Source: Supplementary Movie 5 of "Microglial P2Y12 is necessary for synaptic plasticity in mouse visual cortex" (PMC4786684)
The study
The authors ask whether microglia, the resident immune cells of the brain, take part in experience-dependent plasticity in the visual cortex of adolescent mice, and what the microglial ADP receptor P2Y12 does in it. They disrupt P2Y12 with drugs or by gene knockout.

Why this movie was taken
Clopidogrel blocks P2Y12 but must first be converted by the liver, so its action inside the brain had to be checked. A living, anaesthetised CX3CR1-GFP/+ mouse (microglia green) was given clopidogrel (50 mg/kg, intraperitoneal). A small laser ablation was made in the cortex by a 3–4 s point scan at 780 nm. Blood vessels were labelled with rhodamine dextran (red) to check that they were not damaged. In vivo two-photon imaging, single panel, z-projections; one image every 5 min for 1 h (12 frames). No clock or scale bar is printed; the exact delay between ablation and first frame is not stated. Separate movies show saline and ticagrelor treatment.

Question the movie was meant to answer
How do microglia and their processes behave around a laser ablation in a clopidogrel-treated mouse, and over what time?

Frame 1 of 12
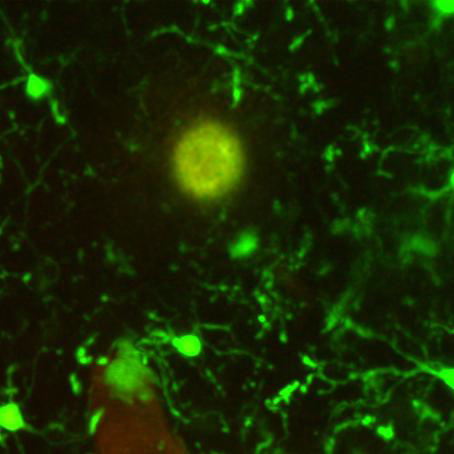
The microglia of this cortex tile the tissue, each soma holding its own territory with fine branched processes that, in the resting brain, constantly extend and retract. Tissue injury releases ATP, which is broken down to ADP; in other work, ADP acting on P2Y12, a Gi-coupled receptor, steers these processes to the damage within tens of minutes while the somata mostly stay put. Clopidogrel's active metabolite blocks P2Y12 irreversibly, but the liver makes it and it is short-lived, so the test is whether enough reaches brain microglia to blunt that convergence.

At this first time point the lesion exists but microglia have not enclosed it. The ablated core is a round body bright in both channels, so it is probably autofluorescent damaged tissue rather than a GFP-expressing cell. Around it lies a zone with few processes, and no ring of tips touches its edge. Several somata surround it at a distance, still bearing branched arbors. One thickened process above ends short of the core, and some branches on the far right carry bulky tips; these may be early responses or ordinary surveillance, which one frame cannot separate. Rhodamine dextran fills a sharply bounded vessel, so there is no sign of major bleeding. A faint haze in both channels surrounds the core; it is probably autofluorescence or scattered light, but a small leak of dye cannot be excluded.

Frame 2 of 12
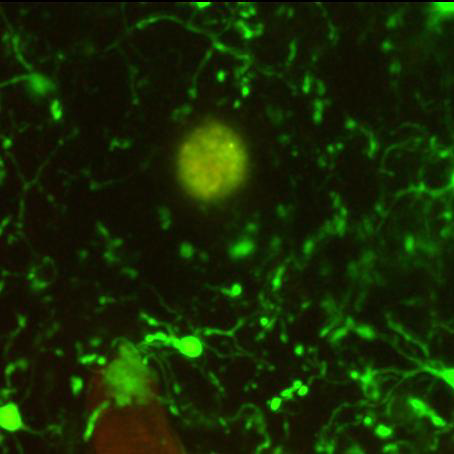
The microglia are remodelling their branches within this first five minutes, but they have not yet converged on the injury. Many process ends that were thin or ragged are now compact, rounded bulbs, especially on the arbor of the lower-right cell and in the cluster to its left. In other work, extracellular ATP makes microglia extend processes with bulbous tips through P2Y12 (PMC7769883). Here the bulbs point to early sensing of damage, though beading or partial retraction could look similar: one branch of the lower-right cell now ends closer to its soma.

Above the core, fine branches of a long process now descend toward it, hinting at directed extension; a focus shift, suggested by the blurred upper-left soma, could also have revealed them. The somata hold their positions, and a process-poor gap still surrounds the core. The damaged tissue itself is settling: most of the faint haze around the core has gone and the core has shifted slightly while the somata have not, as if the wounded tissue were relaxing locally. So clopidogrel has not frozen process motility, but it is too early to judge whether P2Y12-guided convergence is blocked.

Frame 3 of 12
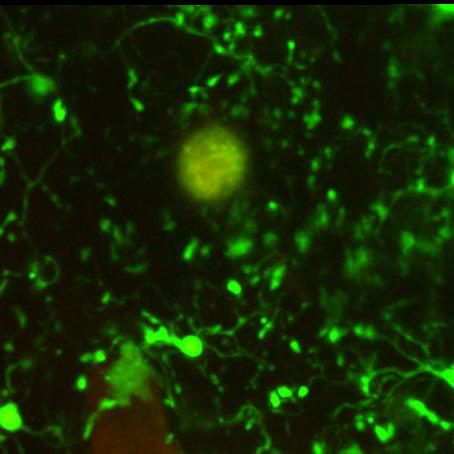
The microglia are now responding on several sides of the injury at once. Process ends from separate cells have swollen into bulbs, and some lie closer to the core. Above it, the fine descending branches of the long process have dimmed to faint shafts ending in compact tips, with more at its upper left. The upper-left soma is about as blurred as before, so depth has hardly changed across this interval and the remodelling is real. Below and to the right, new bulbs and faint, blurred processes occupy part of the formerly sparse zone. Most bulbs look detached, probably because their connecting shafts are too thin or dim to resolve.

The somata stay in place, so cytoplasm is probably being redistributed into existing arbors rather than whole cells migrating. The bright core is about a fifth shorter than in the first frame, mostly by drawing in on its upper side. No tips have reached it, so the change comes from settling or fading of the damaged tissue rather than microglial clearance.

A shared response around the lesion fits a diffusing cue such as ATP/ADP. Bulbs alone do not show that P2Y12 is working, and no tips form a ring on the core; five-minute sampling cannot link every bulb to its predecessor, so sustained inward movement remains to be shown.

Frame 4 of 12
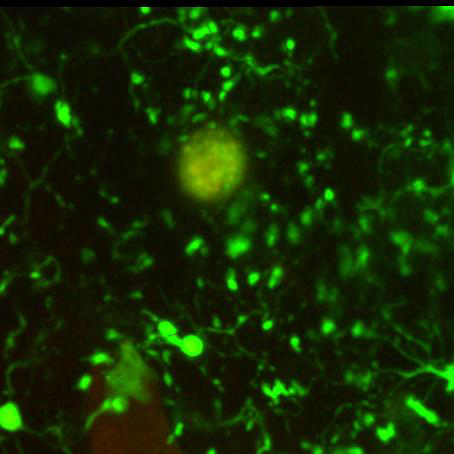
The microglia are now sending their processes inward, the directed movement that was missing from the earlier frames. Above the core, the leading profiles have advanced by a small fraction of the core's width, and a few faint ones reach its upper rim. A bulbous tip on the upper left also seems to have moved toward it. To the right and below, bulbs lie in a loose arc with some nearer the core, while the left flank stays sparse. The somata have not moved, so reach comes from process extension, probably by actin assembly at the tips.

Advance from several directions fits chemotaxis up an ATP/ADP gradient. It does not by itself show that P2Y12 still works: in P2Y12-knockout mice, processes also orient and move toward a laser injury, but pause about 40 µm from its centre and close in only slowly (PMC7769883). What will tell more is whether these tips go on to crowd the core or stall short of it. Farther out, a branch of the lower-right cell has faded near its bulbous end, perhaps withdrawing or leaving the imaged depth. The ring is still incomplete.

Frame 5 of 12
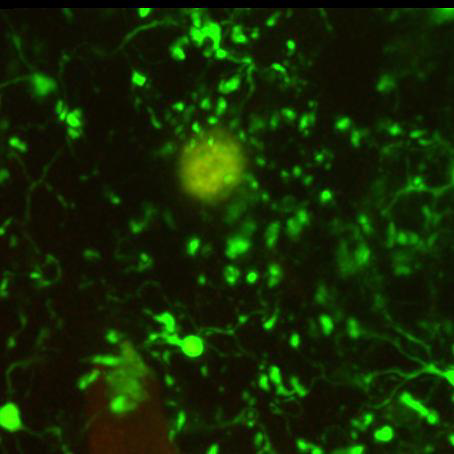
The microglia have made first apparent contact with the injury: their leading tips now reach the core on its upper and right sides, about 20 minutes into imaging. Above it, small bulbs that ended short of the rim now sit on it, and a few overlap the core, though a projection cannot tell contact from passing over or under. At one fork above the core, the twig that ran sideways has thinned away, leaving a bulb farther out, while a faint twig already pointing at the core has thickened and lengthened. The cell seems to shift growth between existing branches, probably by favouring actin assembly in inward-facing ones while others withdraw. On the right, small bulbs have entered the formerly empty gap.

Convergence is uneven: the large bulbs below have barely moved and the left flank remains sparse, perhaps because fewer arbors lie within reach there. Somata still hold their places. Reaching the core, rather than stalling short of it, strengthens the case that clopidogrel leaves directed chemotaxis largely working, but whether it is slowed needs the saline comparison.

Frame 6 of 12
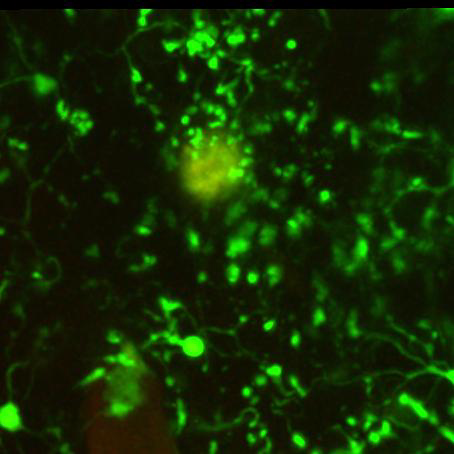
The microglia are now building up contact on the injury, with tips accumulating where the first ones arrived. On the core's upper and right edges, the few small bulbs have become brighter, closely packed groups, some overlapping it. Probably more branches are arriving while cytoplasm flows into those already there, helping to wall off damaged tissue.

At the upper left, a thin shaft now links a chain of bulbs descending from a long process toward the core. This supports the earlier idea that seemingly detached bulbs sit on barely visible shafts. Above, the thick bright profile has broken up into many lobes, as if its cytoplasm were being shared among new branches.

The response remains lopsided: the large bulbs below have advanced little, and the lower and left edges are mostly bare. The clearly visible somata stay put. Convergence about 25 minutes into imaging argues against clopidogrel strongly blocking P2Y12 on these cells, though partial slowing remains possible.

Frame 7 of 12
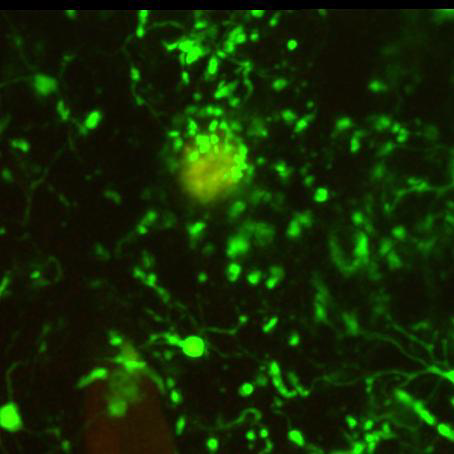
The microglia are turning scattered contacts into a partial wall: on the core's right edge, separate bulbs have packed into a nearly continuous crescent, and more tips now overlap the upper part. At the upper left, the outermost bulb of the descending chain is gone from its former place, leaving a thin shaft aimed at tips on the rim. The bulb probably travelled inward with its cytoplasm, drawing the shaft out behind it.

Recruitment is also spreading to the sparse sides. Directly below the core, a bulb that had been almost still has advanced by about a fifth of the core's width, while the larger body beside it has not moved. At the lower left, a process end has elongated toward the core with a thin shaft behind it. Near the soma farther below, a thick branch has given way to a chain of bulbs farther out, perhaps cytoplasm moving along that arbor. At the far upper left, a lobed cluster has condensed into one bulb slightly nearer the injury.

The lower and left edges remain mostly uncovered and the visible somata stay put. Continued convergence at about 30 minutes fits largely preserved P2Y12 signalling despite clopidogrel.

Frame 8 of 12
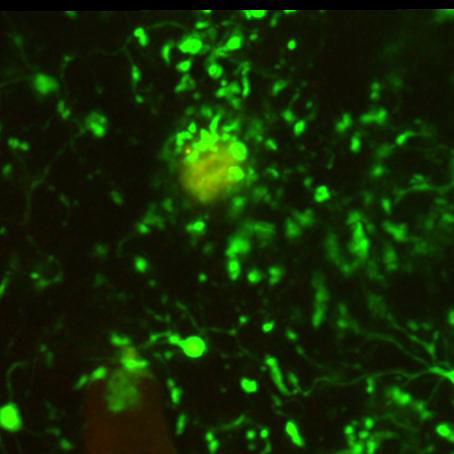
The microglia are now reshaping the contacts they have made rather than simply adding more. On the core's right edge, the crescent of small bulbs has become two large, smooth, rounded bodies with a gap between them, so the wall there is not yet stable. Neighbouring tips have probably swollen or pressed together as cytoplasm flowed in. They approach the size of a soma, but no soma has travelled there; early engulfment is possible but not shown. Along the upper rim, separate bulbs have merged into a nearly continuous mass.

Below and to the left, the chain of bulbs has dwindled to a single bulb near its core-facing end, so the arbor's cytoplasm seems to have gathered there rather than moved farther in. The process end above it has broadened into faint lobes facing the injury, and the bulb directly below the core has edged closer. The thin shaft on the upper left has faded, so inward travel of its bulb, suggested last time, is less certain; withdrawal is possible.

The lower edge stays mostly open. Contacts persist and grow at about 35 minutes despite clopidogrel.

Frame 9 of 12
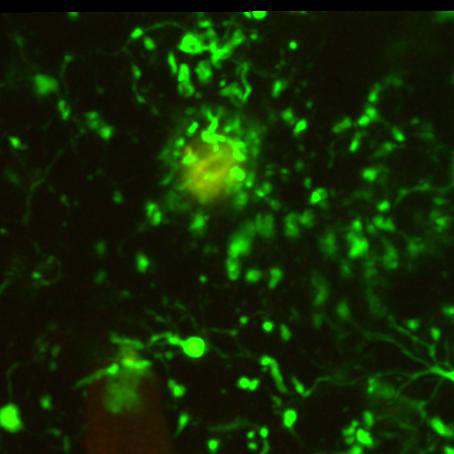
The microglia are spreading their contacts over the injury, and the wall stays fluid as it grows. On the core's right edge, the upper of the two large rounded bodies has lost its smooth outline and become an elongated lobe, almost continuous with a thick, branched profile along the upper rim. This suggests that the body was a temporary swelling of process cytoplasm, which weakens the earlier idea of engulfment; the lower one persists but is smaller.

A faint halo of fine profiles now surrounds more of the core, including its previously sparse left flank, and a small bright profile lies over its centre. These are probably thin tips or sheets arriving out of focus, though scattered light could add to the haze. At the lower left, the faint lobes have condensed into paired bulbs.

The visible somata stay put. At about 40 minutes, coverage is broader but the lower edge is still thinly covered, so clopidogrel has not stopped process recruitment.

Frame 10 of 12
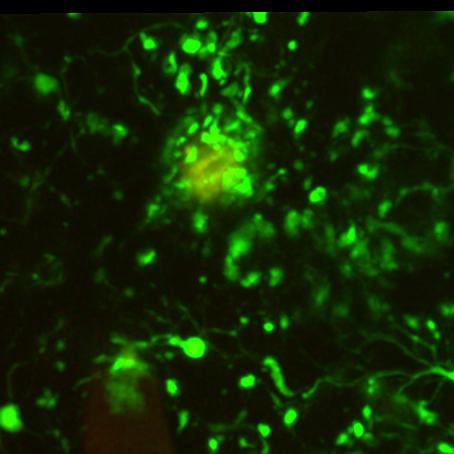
The microglia are massing cytoplasm at the injury's lower right, where the rounded body of the last frame has become an angular, lobed mass roughly twice as wide, with a dimmer patch inside. Several tips have probably fused in projection or flattened into a sheet folding over debris; a forming phagocytic cup could look similar, so engulfment, played down last time, stays open but unproven. Swelling at this edge has come and gone, so the size may not last.

Around the rest of the core, the hazy halo has resolved into many short profiles, including on the left flank, which favours real tips over scattered light. At the upper left, the faded shaft is bright again and ends in an elongated tip pointing at the core, making lasting withdrawal less likely.

The large bulbs below and the visible somata hold their places. At about 45 minutes, process recruitment continues despite clopidogrel, though the lower edge remains the thinnest part of the wall.

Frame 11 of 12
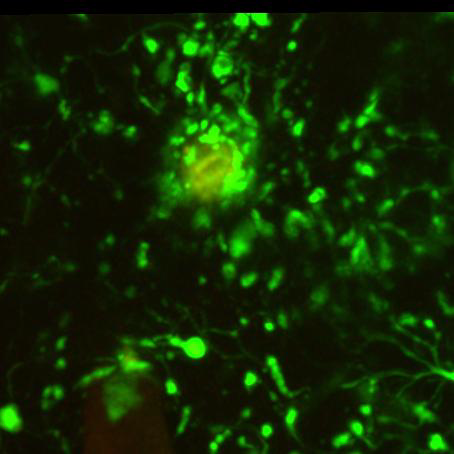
The microglia are joining their contacts into a firmer wall on the injury's right side. The angular mass there has lost its dim patch and now runs up into a continuous band reaching the upper-rim tips. Tips have probably flattened against the core and against each other, though overlap in projection could mimic fusion. Such quick filling of the hollow fits shifting lobes better than a stable phagocytic cup.

Hollow bulbs keep coming and going away from the core. One above it, an open hook in the last frame, is now ring-shaped, a neighbour that had a dark centre ten minutes ago is solid, and one to the lower right has curled into a cup. These may be folded tips or fluid-filled vacuoles, so a hollow alone does not show debris uptake.

On the lower left flank, separate profiles have thickened into a hazy cluster. The upper-left shaft's tip has not advanced, and the lower edge remains thin. Somata hold still, so at about 50 minutes the response is mainly consolidating existing contacts, despite clopidogrel.

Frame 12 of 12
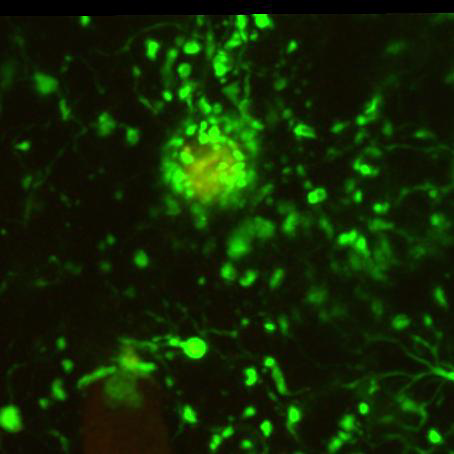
The microglia have closed in on the injury's left flank, so about 55 minutes into imaging their processes line most of the core. The hazy cluster there has sharpened into a packed row of bright bulbs overlapping the core's left edge, probably tips arriving and filling with cytoplasm. On the right, the continuous band has separated into several rounded bulbs, so last frame's firmer wall was probably crowded tips overlapping rather than fused.

Above the core, the ring-shaped bulb has become solid and lobed, and the cup to the lower right is now a compact profile. Such brief hollows fit folding tips, although one bulb farther right has kept a dark pocket for about ten minutes, so a vacuole is possible there.

The lower edge remains thinnest. The largest body below has not moved, but the bulb to its left has halved its gap to the core since 20 minutes. The visible somata have stayed put throughout. In the saline movie, signal around the core also rose halfway by about 35 minutes, whereas with ticagrelor the tips stopped in an arc short of it. So these microglia behave like untreated ones, probably because too little active clopidogrel metabolite reached them; one movie per condition cannot exclude mild slowing.

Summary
Microglia keep their somata in place and respond to damage by redeploying processes. In other work, injury ATP is broken down to ADP, which steers processes through P2Y12. In this clopidogrel-treated mouse, the core initially sat in a process-poor zone. By 5–10 min, fine branches had given way to bulbs across much of the field, probably as cytoplasm gathered at tips, although focus also changed in the first interval. The bright core shrank by about a fifth before any tip arrived. By 15 min, tips were advancing from above and approaching from the right, with first apparent contact by about 20 min. Between 25 and 35 min, contacts multiplied along the upper and right edges, though projection cannot prove touch. From 40 min, profiles also appeared on the left, and by 55 min bulbs lined most of the core, with the lower edge thinnest. One bulb cluster at the upper left could be followed inward for more than a core width, direct evidence of sustained advance. Individual contacts swelled, merged and split, so the wall stayed fluid. The somata stayed in place. Vessel dextran signal halved without any build-up in the tissue; an early haze around the core cleared within 5 min.

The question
Despite clopidogrel, microglia converge on the ablation with their processes: advance by 15 min (frame 4), apparent contact by 20 min (frame 5), a partial wall by 30 min (frame 7) and near-enclosure by 55 min (frame 12). These times run from the first image; the delay after ablation is unknown. The companion movies make this informative. In the saline mouse, signal just around the core reached half its final rise at about 35 min, the same as here, so no large slowing is visible. With ticagrelor, tips gathered in an arc that stopped short of the core, and in the P2Y12 knockout the core stayed mostly uncovered. In another study, knockout processes did approach a laser injury but paused about 40 µm from its centre and closed in slowly (PMC7769883). Early crowding onto the core therefore argues that P2Y12 was not strongly blocked here. The simplest reason is that neither clopidogrel nor its metabolites normally cross the blood–brain barrier (PMC10380815); failed conversion in this animal is also possible. One movie per condition, with different lesions, cannot exclude mild slowing.

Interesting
1. Bulbs formed far from the core, including on arbors that sent little toward it, while fine branches became sparse. A spreading signal, perhaps astrocytic ATP, may remodel arbors separately from steering them. ATP is known to produce bulbous tips through P2Y12, and movement far from a laser injury can outlast convergence (PMC7769883). An uninjured mouse of the same study kept branched arbors, but bulbs were common with ticagrelor too, so they do not by themselves report P2Y12. The change is fairly clear, though focus drift may hide fine branches; an ATP sensor would test the cause.

2. Elongated profiles gathered across the vessel end by 30 min and persisted to 55 min. Microglial processes may be attending to a stressed vessel, or a perivascular macrophage, also CX3CR1-positive, may be reshaping. Profiles also gathered beside a vessel in the saline movie, so clopidogrel is not needed for it. I am moderately sure of the change, not of cell identity. A macrophage marker such as CD206 and a small-tracer leak test would help.

3. The large body just below the core was present at the start and never came nearer, so it may be an out-of-focus soma rather than a lagging bulb. A smaller bulb to its left halved its gap to the core between 20 and 50 min. Coverage nevertheless stayed thinnest on that side. Nearness may not predict recruitment, but confidence is low. Three-dimensional tracing across repeated lesions would test this.

